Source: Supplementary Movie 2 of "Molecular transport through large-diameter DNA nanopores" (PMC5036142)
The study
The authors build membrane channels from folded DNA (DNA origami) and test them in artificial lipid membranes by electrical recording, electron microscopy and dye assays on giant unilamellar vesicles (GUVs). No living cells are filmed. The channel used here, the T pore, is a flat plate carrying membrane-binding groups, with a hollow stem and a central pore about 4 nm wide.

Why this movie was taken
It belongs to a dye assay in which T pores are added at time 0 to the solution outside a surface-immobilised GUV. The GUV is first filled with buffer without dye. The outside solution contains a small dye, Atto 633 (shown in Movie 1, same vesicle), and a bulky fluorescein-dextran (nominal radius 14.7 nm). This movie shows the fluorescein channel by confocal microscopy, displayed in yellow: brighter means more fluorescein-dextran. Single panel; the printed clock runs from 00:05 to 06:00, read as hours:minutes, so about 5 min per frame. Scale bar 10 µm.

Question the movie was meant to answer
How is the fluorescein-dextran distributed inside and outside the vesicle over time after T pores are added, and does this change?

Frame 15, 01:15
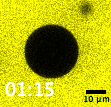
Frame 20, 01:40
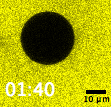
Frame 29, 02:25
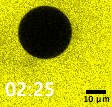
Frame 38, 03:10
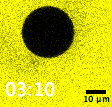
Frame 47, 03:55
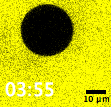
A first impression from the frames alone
Single-step rise of lumen fluorescence in the dextran channel, about 160 min after pore addition. Seen: at 02:45 the whole lumen is evenly brighter than at 02:35-02:40, while bath brightness and contrast look the same. The notes measured about 3% rising to 9% of the bath level. In Movie 1 Atto 633 fills the same lumen in this interval. Inference: a small amount of fluorescein-labelled material entered, or another signal appeared in this channel. The background predicts full dextran exclusion, so a small, even step needs explaining. Candidates are partial entry of intact dextran through a brief wide opening, short dextran chains or free fluorescein passing through T pores, or spectral spill-over from Atto 633.

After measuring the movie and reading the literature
Excluded big-dye channel brightens as vesicle fills
In one artificial vesicle, just when a small dye rushed in, the colour channel for a large dye reported as shut out also brightened inside and the vesicle looked slightly smaller, which may mean that the membrane opened wider for a short time, although this was not tested.

What is missing comes first. Only one vesicle can be examined, there are no raw files, and no Atto-only or size-filtered dextran sample exists to say which molecule makes the light. The light is measured; its cause is inferred.

The movie is meant to show that large fluorescein-dextran stays outside a vesicle while small Atto 633 enters through DNA pores. At 02:45 the interior brightens in the dextran channel from 1.9 to 5.3 counts per pixel, while the bath stays at about 61-62. Display scaling is unchanged, the noise grows as photon counting predicts, and the rise is even across the lumen. The first reader's observation is confirmed.

The apparent return to black in the next frame is a display effect: later frames were re-contrasted with the dark end clipped. Fitting lumen and bath together gives 6.4-9.8 counts in 17 of 17 later frames. The same method on artificially clipped known frames never reads the old level as more than 2.8. It fails on the earliest, wholly clipped frames, and the exact later level is uncertain.

In the same interval Atto fills from 0.10 to 0.93 of bath and the radius in the dextran channel falls by 2.7%. The Atto channel supports only a smaller change. Afterwards Atto inside falls to 0.85 of bath, which is odd if many pores stayed open.

I favour, at about even odds, a temporary opening wider than the pore that later mostly closed. Several results speak against it. Simple diffusion predicts more dextran than is seen once Atto is full. Known rupture pores last about a second, too short here. The paper's own trace of this vesicle is flat after filling, unlike Movie 1. A fast-filling vesicle in Movie 5, with biotin-linked pores, stays level with the bath. Free fluorescein or short chains passing through T pores explain the light more simply, but not the radius or Atto decline. Spill-over from Atto is bounded only weakly, and a small rise in Movie 4's outside level goes the wrong way for excluding it.

The paper reports the Atto jump, states that dextran could not enter and that larger holes are ruled out; its panel at 02:45 is black inside. Supplementary Figs 18-20 do not show this event. The nearest paper opened, PMC6906287, reports exclusion of 500 kDa dextran with a wider DNA pore. What remains new is one unreported rise in one vesicle. Raw two-channel files, an Atto-only sample and filtered dextran would decide.

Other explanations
1. Free fluorescein or short labelled chains through T pores, about 27%. For: fits the light and its timing, needs no wide hole, plausible in a dextran conjugate (general knowledge). Against: does not explain the radius step or Atto decline; if as fast as Atto, frame 33 should hold 92% of the final rise, whereas later fits are higher (5.3 then 7-8), within about two counts.
2. Atto 633 spill-over, about 12%. For: timing; in Movie 4 the Atto-only outside rises 4.8 -> 5.5 display units as Atto bath rises 94 -> 121, which goes against dismissing it. Against: that level is under 2% of display maximum with the dextran lumen saturated, but gains and concentrations are not comparable, so the bound is weak. Red dye is poorly seen in a green channel (general knowledge).
3. Focus shift, about 8%. Could give the radius step. Against: the lumen rise is even, earlier radius drift left lumen light unchanged, and Atto really fills.
4. Display or detector change, about 5%. Excluded for display scaling at frame 33; a hidden detector change that leaves the bath unchanged is hard to picture. Display change does explain the apparent drop at frame 34.

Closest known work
Nearest: PMC6906287 (passages opened). Same assay with a 9 nm DNA pore and 500 kDa FITC-dextran outside; rapid small-dye filling, 500 kDa dextran reported excluded. Opposite result.
PMC5036142 (source, opened): Atto filling of this vesicle reported; dextran reported excluded.
PMC4197780 (passages opened): tense vesicles open transient pores, exchange part of their content, shrink and reseal. Same kind of process; osmotic trigger, pore life about 1 s, no DNA pores.
PMC8323123 and PMC5906680 (search result only): light-made transient pores for loading; DNA pores remodelling membranes. Not opened.
Left as new: in 1 vesicle, an unreported rise in the dextran channel together with small-dye filling, persisting behind display clipping.

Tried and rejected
Display change as cause of the frame-33 rise (same grey levels, photon-like noise). Frame-34 drop as loss of dye (re-contrasting). Bath-only and lumen-only fits as stand-alone measures (biased). Frames 1-6 (lumen clipped). Movie 4 as spill-over control (saturated, weak). First Atto masks were misplaced because the movies are cropped differently, replaced in checks. Atto ring fits after frame 40 are often unstable and not used. Movie 5 radius before and after filling: the method switched from edge to ring, so not usable. Movie 5 other vesicles: second 1.15 falling to 0.94, third filling slowly to 1.11.

